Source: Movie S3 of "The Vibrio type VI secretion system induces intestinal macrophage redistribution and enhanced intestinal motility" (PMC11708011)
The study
The authors colonise initially germ-free zebrafish larvae with a single zebrafish-native Vibrio strain (ZWU0020), wild-type or mutant, and test whether its type VI secretion system, a syringe-like apparatus that injects effectors into neighbouring cells, affects gut movement and host immune cells.

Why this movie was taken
It is the mutant half of a comparison of gut motility. The larva, 6 days post-fertilisation, was inoculated at 5 days with Vibrio ∆ACD, which lacks the actin crosslinking domain of the spike protein VgrG-1 (the file caption prints only "Vibrio ACD"; the ∆ is taken from the text). A companion movie shows wild-type Vibrio. Single panel, live differential interference contrast (DIC) microscopy, greyscale, no fluorescent marker. The field is part of a roughly 400 µm segment of the posterior intestine, filmed about 24–30 h after inoculation. Recorded at 5 frames per second for 5 min; the file has 300 frames, about 1 s apart by the printed clock (0.0 to 299.0 s). Scale bar 100 µm.

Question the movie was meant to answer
Does the gut move in this larva, and if so where, how far, how often and in what pattern?

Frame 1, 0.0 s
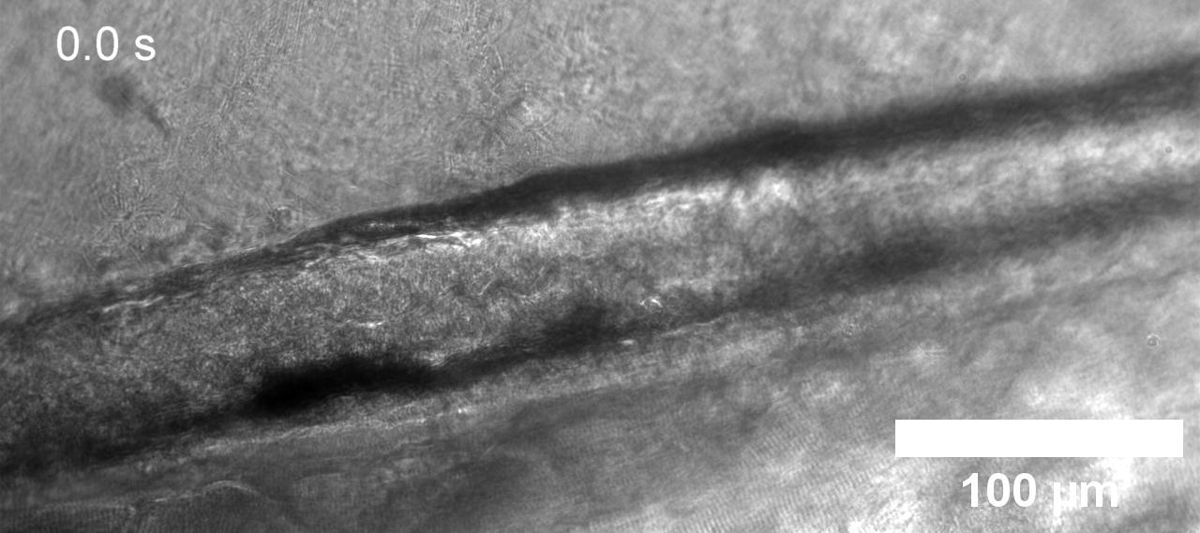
The subject is the posterior intestine, an epithelial tube wrapped in smooth muscle, inner circular and outer longitudinal, under the control of enteric neurons. Interstitial cells of Cajal help pace the muscle. In larvae of this age, local contractions normally narrow the tube and can travel along it, mixing and moving the contents; rectal contractions expel them. Here the lumen was germ-free until one Vibrio strain was introduced about a day earlier. This strain keeps its type VI secretion apparatus but lacks the VgrG-1 domain that crosslinks actin in host cells, so the movie asks how the gut moves without that activity.

The intestine appears as an oblique tube, roughly 50–60 µm across, its finely granular interior bordered by dark margins. The contrast is optical, so individual muscle layers, neurons and bacteria cannot be identified. The very dark patch along one margin is probably melanophore pigment, while fine cross-striations in the tissue beside the gut fit skeletal trunk muscle, a useful reference for separating gut contraction from whole-body movement. No tight constriction closes the tube in this view, but its gentle contours could belong to rest or to any phase of a shallow wave. One frame cannot establish motility; wall displacement over the coming seconds will.

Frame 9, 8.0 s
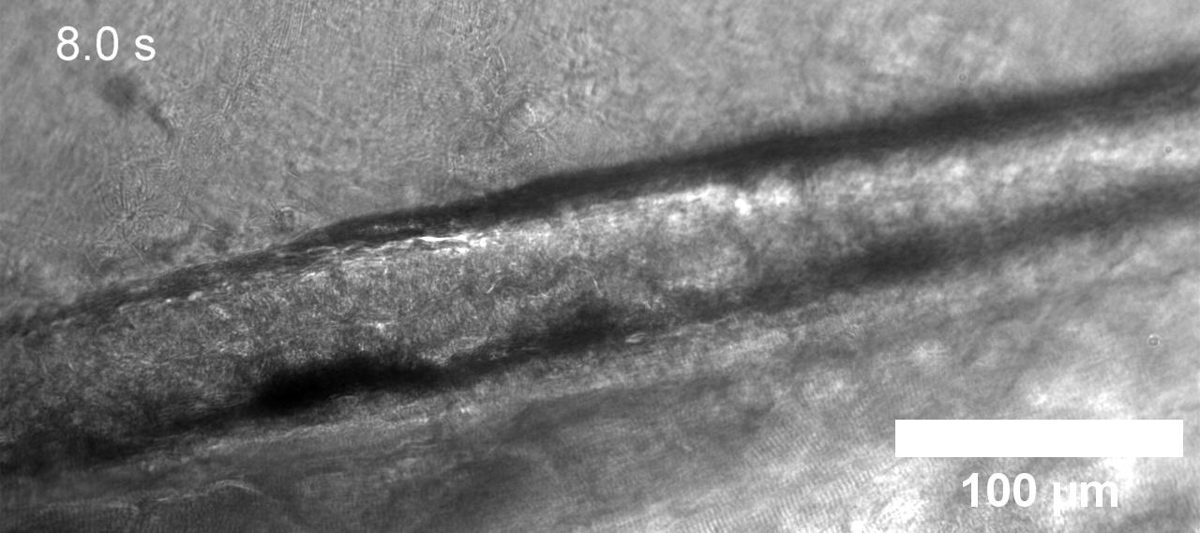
The gut eases gradually back toward a narrower resting shape over these 8 s, without a closing contraction. In the half of the segment away from the dark pigment patch, the wall facing away from the trunk muscle loses a slight outward bulge and moves inward by about 1-1.5 µm, so the tube narrows there by about 1-3 µm. The movement is fastest in the first few seconds but has not stopped by 8 s. Over most of the segment the tissue inside also slides about 2-3 µm lengthwise, away from the pigment-patch end. The trunk muscle shifts by less than 1 µm, which argues against a body twitch.

A slow, decelerating return of this kind fits smooth muscle settling after a movement that began before the recording, although the start of that movement was not seen. A weak tug from a neighbouring stretch remains possible, and a slight focal shift could explain part of the textural change. The granular contents also vary finely; swimming Vibrio might contribute, but individual cells are not resolved. Eight seconds is too short to judge contraction frequency.

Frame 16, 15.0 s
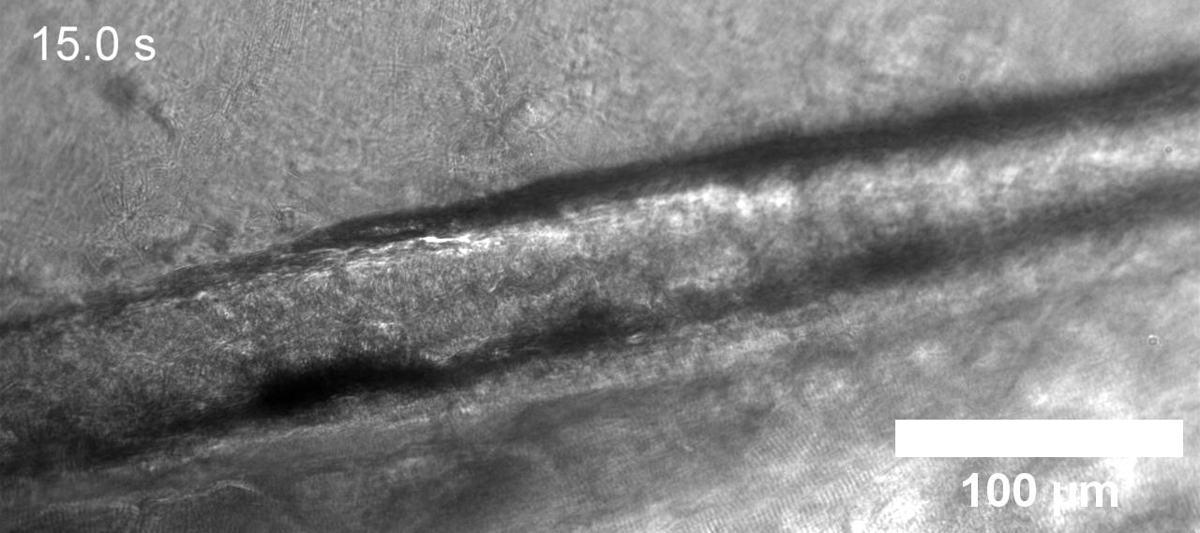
The gut is in a quiet phase: over these 7 s neither wall makes a contraction that stands out from frame-to-frame variation. Both margins keep nearly the same spacing, and the slight inward position reached earlier neither deepens nor clearly reverses. A small curved, fold-like line and a bright fleck inside the tube hold their places, so neighbouring material is not being carried along it. Only the finest grain flickers, which swimming bacteria or noise could cause.

The circular muscle is probably holding a steady tone between contractions here, although resting muscle and a sustained weak contraction would look alike. This stillness does not show that motility is impaired. In other studies of larval zebrafish, propagating contractions typically recur about once or twice a minute, so a pause of this length falls well within a normal cycle. The earlier shift therefore remains an isolated, small movement, with no rhythm yet established.

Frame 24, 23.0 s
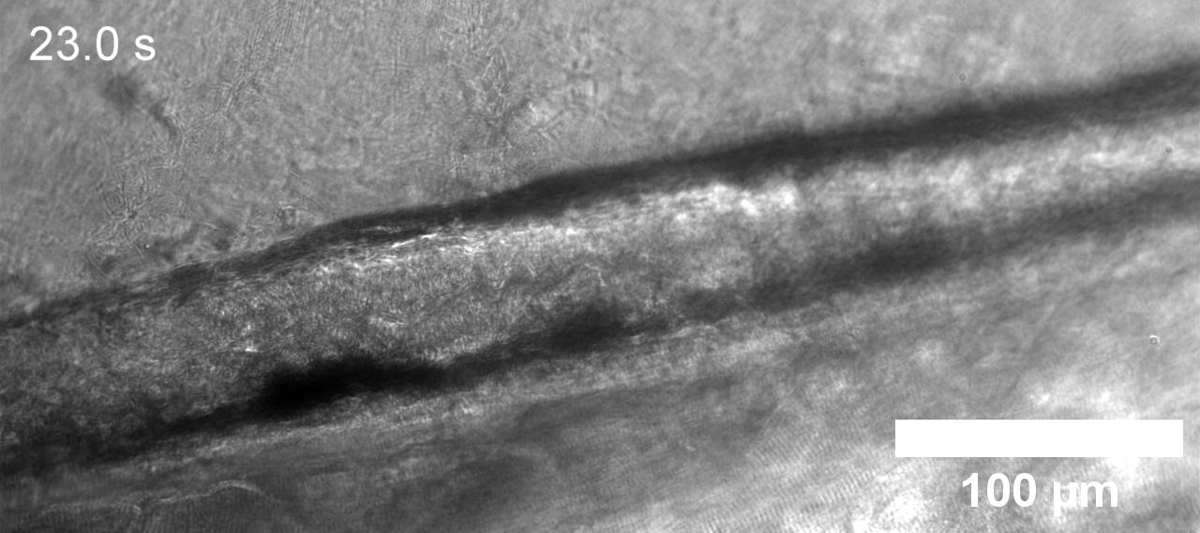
The gut leaves its quiet phase as lengthwise motion starts beside the pigment patch and spreads along the tube. Until about 19 s it is nearly still. Then the tissue beside the patch begins to slide away from the patch end, and the stretch beyond it joins in turn, so that by about 22-23 s tissue some 150 µm farther along is moving too. The internal lines have slid about 2-3 µm by 23 s, while tissue on the near side of the patch starts moving the opposite way, so the gut between is being stretched. The wall facing away from the trunk muscle begins to bow outward slightly. The trunk muscle stays in place, so the body did not twitch.

The sequential start, at roughly 40-50 µm/s, is what a travelling wave of muscle activity would produce, although one episode cannot show that it recurs. No narrowing leads it. Longitudinal muscle pulling the wall lengthwise, or relaxation ahead of a contraction outside the field, would each fit. About 20 s separate this from the opening movement, but two events do not establish a rhythm.

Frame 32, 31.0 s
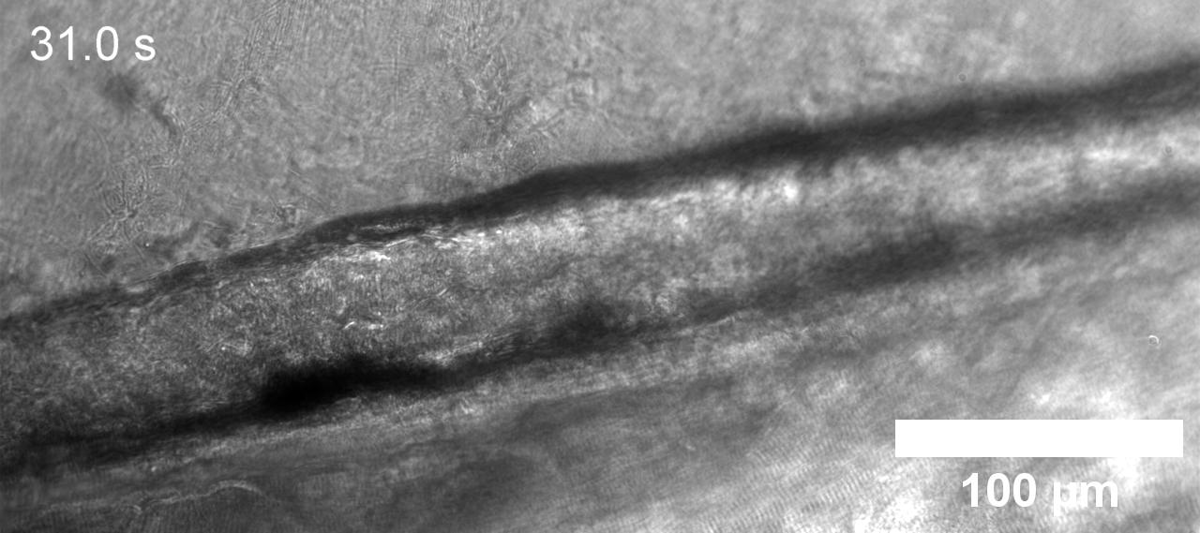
The gut carries the movement that began near 20 s along the whole segment and then pulls back, the first complete travelling episode seen here. At 23-26 s the far part of the segment slides 2-3 µm away from the patch end, while the stretch beside the patch has already reversed. Between about 26 and 31 s the reversal spreads outward, and the tissue beyond the patch slides about 5 µm back toward it, fastest at 28-31 s. Both margins bow outward as this passes: the tube widens by about 2-4 µm, near 26 s beside the patch, 28 s farther on and 29 s toward the far end. The curved bright folds near the patch and the uneven wall belong to this active state. The trunk muscle stays in register.

The gut therefore passes a wave of lengthwise pull and slight widening from one stretch to the next, without squeezing its lumen shut. Longitudinal muscle shortening would slide the wall and fatten the tube together; contents or relaxation could also widen it, and some tilt of the tissue through focus is likely. The shallow amplitude suits weak mixing better than forceful propulsion, though transport of contents is not reported.

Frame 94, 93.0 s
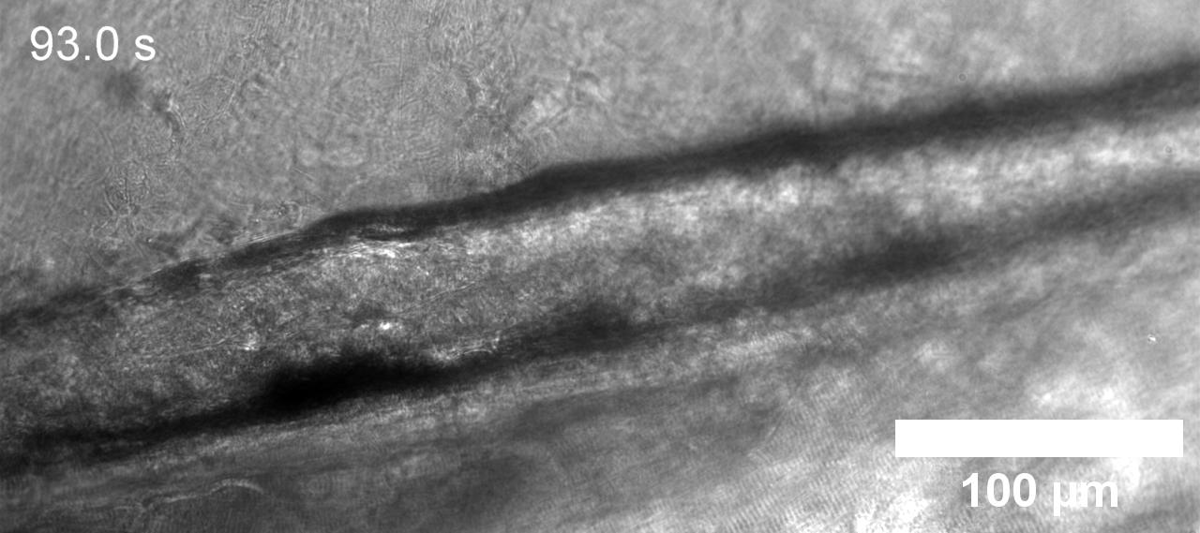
The gut finishes its first full episode, rests, runs a second and begins a third, so the activity recurs rather than being an isolated adjustment. By about 40 s the return slide is over, and the walls drift back to a narrower shape by about 53 s. At 53-58 s the tissue beyond the pigment patch again slides 3-4 µm away from the patch end, starting beside the patch and reaching the far part about 4 s later; by 70 s it has slid back by a similar distance or slightly more. The tube widens by about 2-5 µm during this and then narrows, while the bright, folded strip under the wall facing away from the trunk muscle returns to focus as the gut rests, up to about 85 s. A third outward slide of about 4 µm follows at 85-90 s, and by 93 s the wall is uneven, the strip has faded and the tissue is starting back. The trunk muscle stays in register.

The starts near 20, 53 and 85 s are about 32 s apart. The uneven wall and faded strip go with motion, and the sharp strip with rest, so the former is probably the active state of the muscle. No narrowing leads or follows the movement; longitudinal shortening that sweeps along the tube explains it better than circular squeezing, with focal change adding to the appearance.

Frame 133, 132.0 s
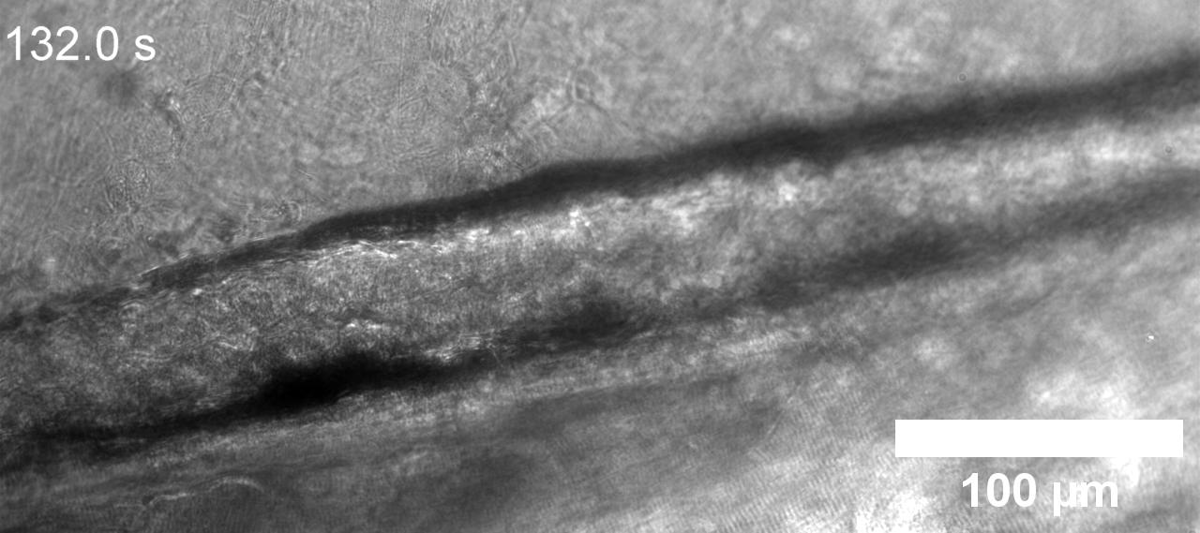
The gut ends one wave, rests, and sends another, stronger one along the segment. From 93 to about 101 s the tissue beyond the pigment patch slides 3-4 µm back toward the patch end; the wall smooths and the strip beneath it sharpens, and this resting state lasts until about 116 s. Then the stretch beside the patch starts to slide the other way, and the start spreads through most of the segment within about 3 s and to its far part by about 124 s. The tissue moves 5-6 µm by 123 s, at up to about 2 µm/s, and has slid back by 132 s. Both margins bow outward, widening the tube by about 2-5 µm, and the strip fades. At 132 s the wall is smoothing and the strip partly returning.

This wave starts about 31 s after the one before, so the recurrence is regular. The same order each time, beginning at the patch and moving away, argues for activity conducted along the gut wall, probably paced by interstitial cells or enteric neurons, rather than the whole segment being tugged at once. Longitudinal shortening could give both the slide and the widening. The trunk muscle stays in register and no closing constriction appears, so a travelling rhythm is shown here but transport of contents is not.

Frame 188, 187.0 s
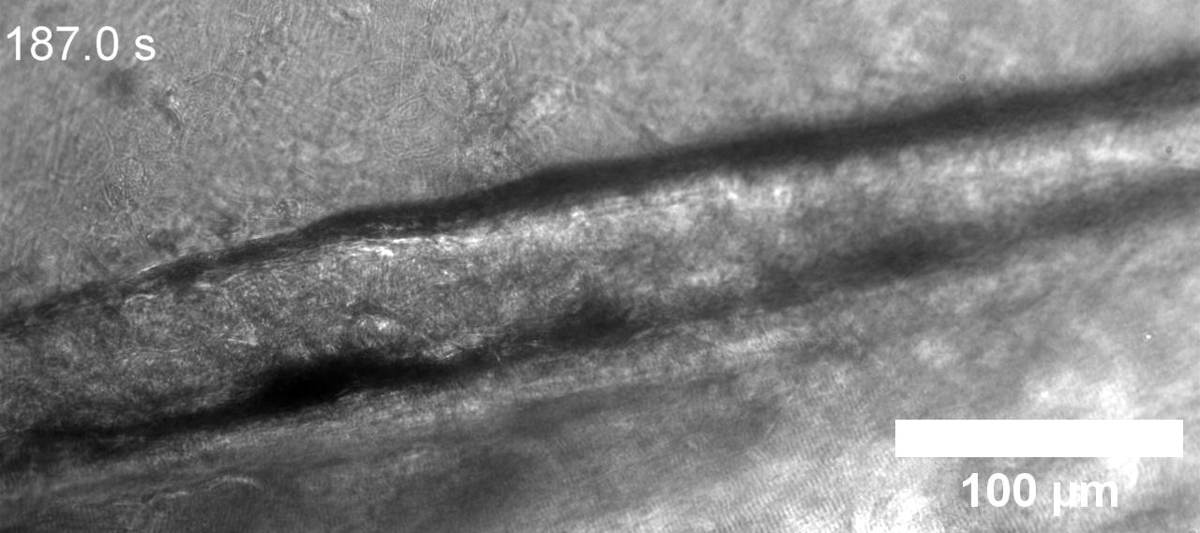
The gut repeats the travelling episode twice more, and the second of these is weaker. After a slow settling up to about 148 s, the tissue beside and beyond the pigment patch slides 3-4 µm away from the patch end by 153 s, then returns by about 164 s; at 156 s, during this active phase, the wall facing away from the trunk muscle is uneven and the internal fold bright. The wall smooths, the strip beneath it sharpens, and the gut rests until about 175 s. The next slide builds more gently, reaching about 2-3 µm by 182 s at well under half the peak speed of the strongest earlier wave, and the return has begun by 183-187 s, when the uneven state is back. In both, movement begins near the patch and reaches the far part some 7-8 s later.

The starts keep to about 30 s, close to two per minute, within the range reported for larval gut contractions in other work (PMC11602112). A steady interval with a variable strength suggests that the timing is set separately from how hard the muscle pulls, as a pacemaker would do. The tube widens by only 1-4 µm as each wave passes, the trunk muscle stays in place, and the tissue rocks back to nearly where it started, so the rhythm is clearer than any net transport.

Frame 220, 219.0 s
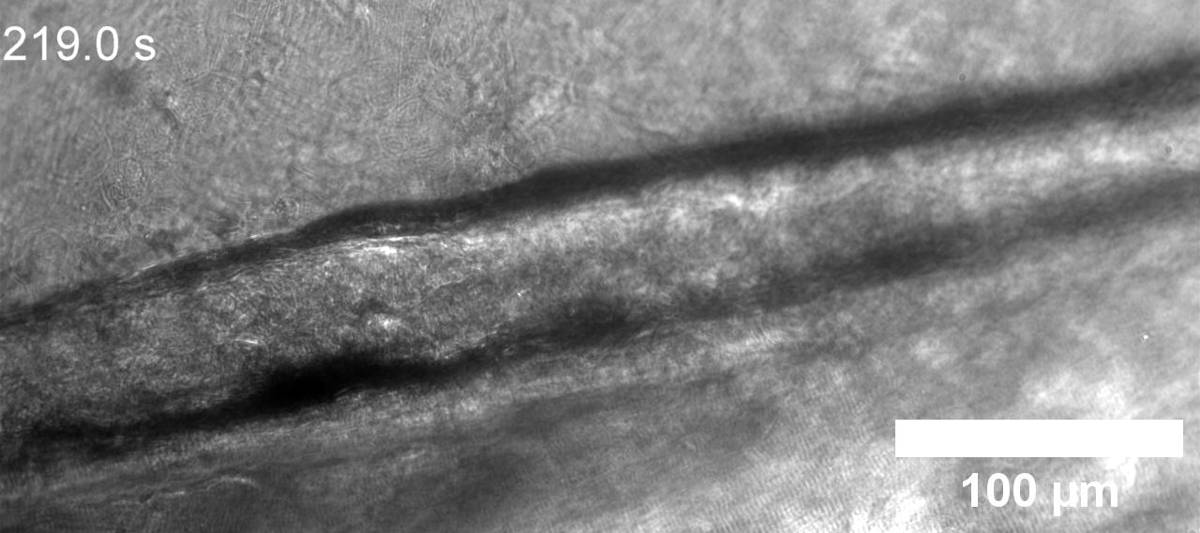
The gut closes one wave, rests, and passes most of another, keeping its pace of about 30 s. Until about 192 s the tissue beyond the pigment patch is still sliding back toward the patch end, 1-2 µm, while the wall facing away from the trunk muscle smooths and the strip beneath it sharpens. It rests until about 207 s. The tissue beside the patch then slides 3-4 µm away from the patch end by 212 s, while the far part moves only about 1 µm and several seconds later. By 214 s the strip has shortened and the wall is uneven, and from 217 s the return slide has begun, about 2 µm by 219 s.

The outward slide of the fleck and fold near the end of the rest is thus the leading part of the wave, and the return follows it in the same order along the gut. The displacement is smaller toward the far end, so the activity either weakens as it travels or is harder to see where the tissue is less sharply in focus. The tube widens by about 2-3 µm as the wave passes. No closing constriction accompanies it, so circular squeezing remains weak or unseen and net transport is not visible.

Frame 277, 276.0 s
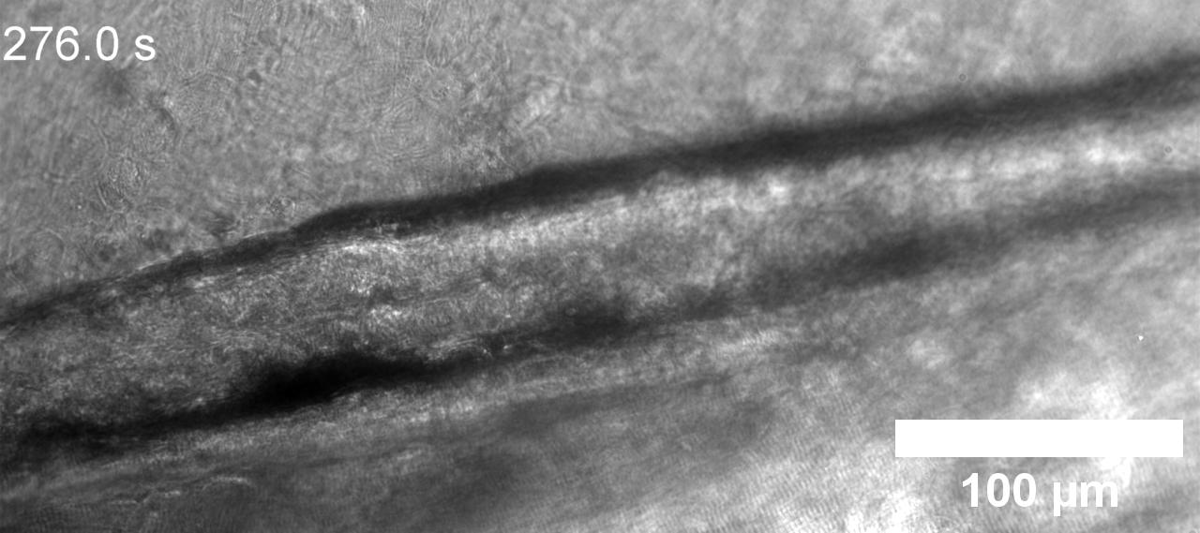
The posterior intestine runs a complete wave and starts another, and this stretch gives the best evidence yet that its tissue rocks lengthwise. The preceding return ends by about 226 s and the gut rests to about 236 s. Between 236 and 245 s the tissue beside and beyond the pigment patch slides 4-5 µm away from the patch end; between 245 and 253 s the bright internal fold and the fine wavy line beside it, probably a mucosal surface, slide together about 5-6 µm back toward it. They hold through about 264 s while the strip beneath the wall facing away from the trunk muscle sharpens. By 272 s both have moved outward again by 3-4 µm, and by 276 s they have started back and the strip has faded.

Shared displacement and return are hard to explain by focus alone. Because each slide starts near the patch and reaches the far part 8-10 s later, a wave conducted along the wall explains them better than one tug on the whole segment; longitudinal shortening, or relaxation beside a contraction out of view, could supply the force. The tube widens by about 2-4 µm with each wave, the trunk muscle stays put and no closing constriction travels with it. Rocking that returns to its start moves the tissue without showing net transport of contents.

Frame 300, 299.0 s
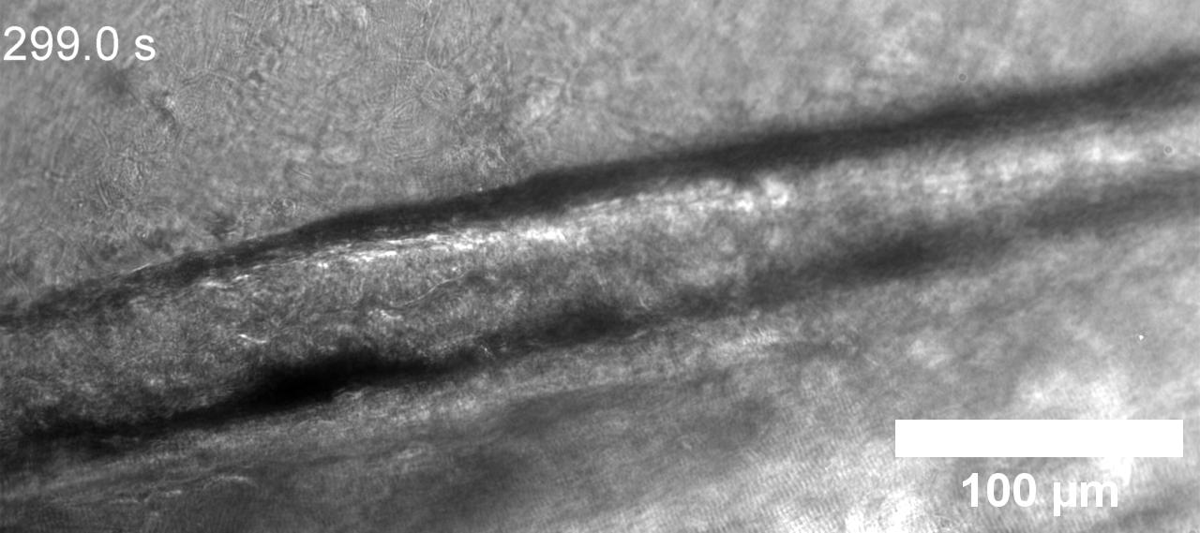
The gut completes a wave, rests, and is just launching another as the recording ends. Between 276 and 280 s, the bright internal fold and the wavy, probably mucosal, line slide together about 4-5 µm along the tube toward the pigment-patch end, the return half of the episode that began near 266 s. By 284 s the strip under the wall facing away from the trunk muscle is sharp, and the tissue nearly holds this position through about 297 s. In the last 2 s the tissue beside the patch slides 1-2 µm away from the patch end, while the far part has hardly moved, so the new wave again starts at the patch. The trunk muscle stays in register.

The short outward and return slides are probably the active phase and the longer hold the resting one, since the tube is widest during the slides and settles to its narrower shape in the hold. The narrowing at the very start of the recording fits the end of an earlier wave in this roughly 30 s rhythm. In this larva the sampled segment passes a shallow wave about twice a minute, rocking the tissue by several micrometres, with no visible closing constriction or net transport.

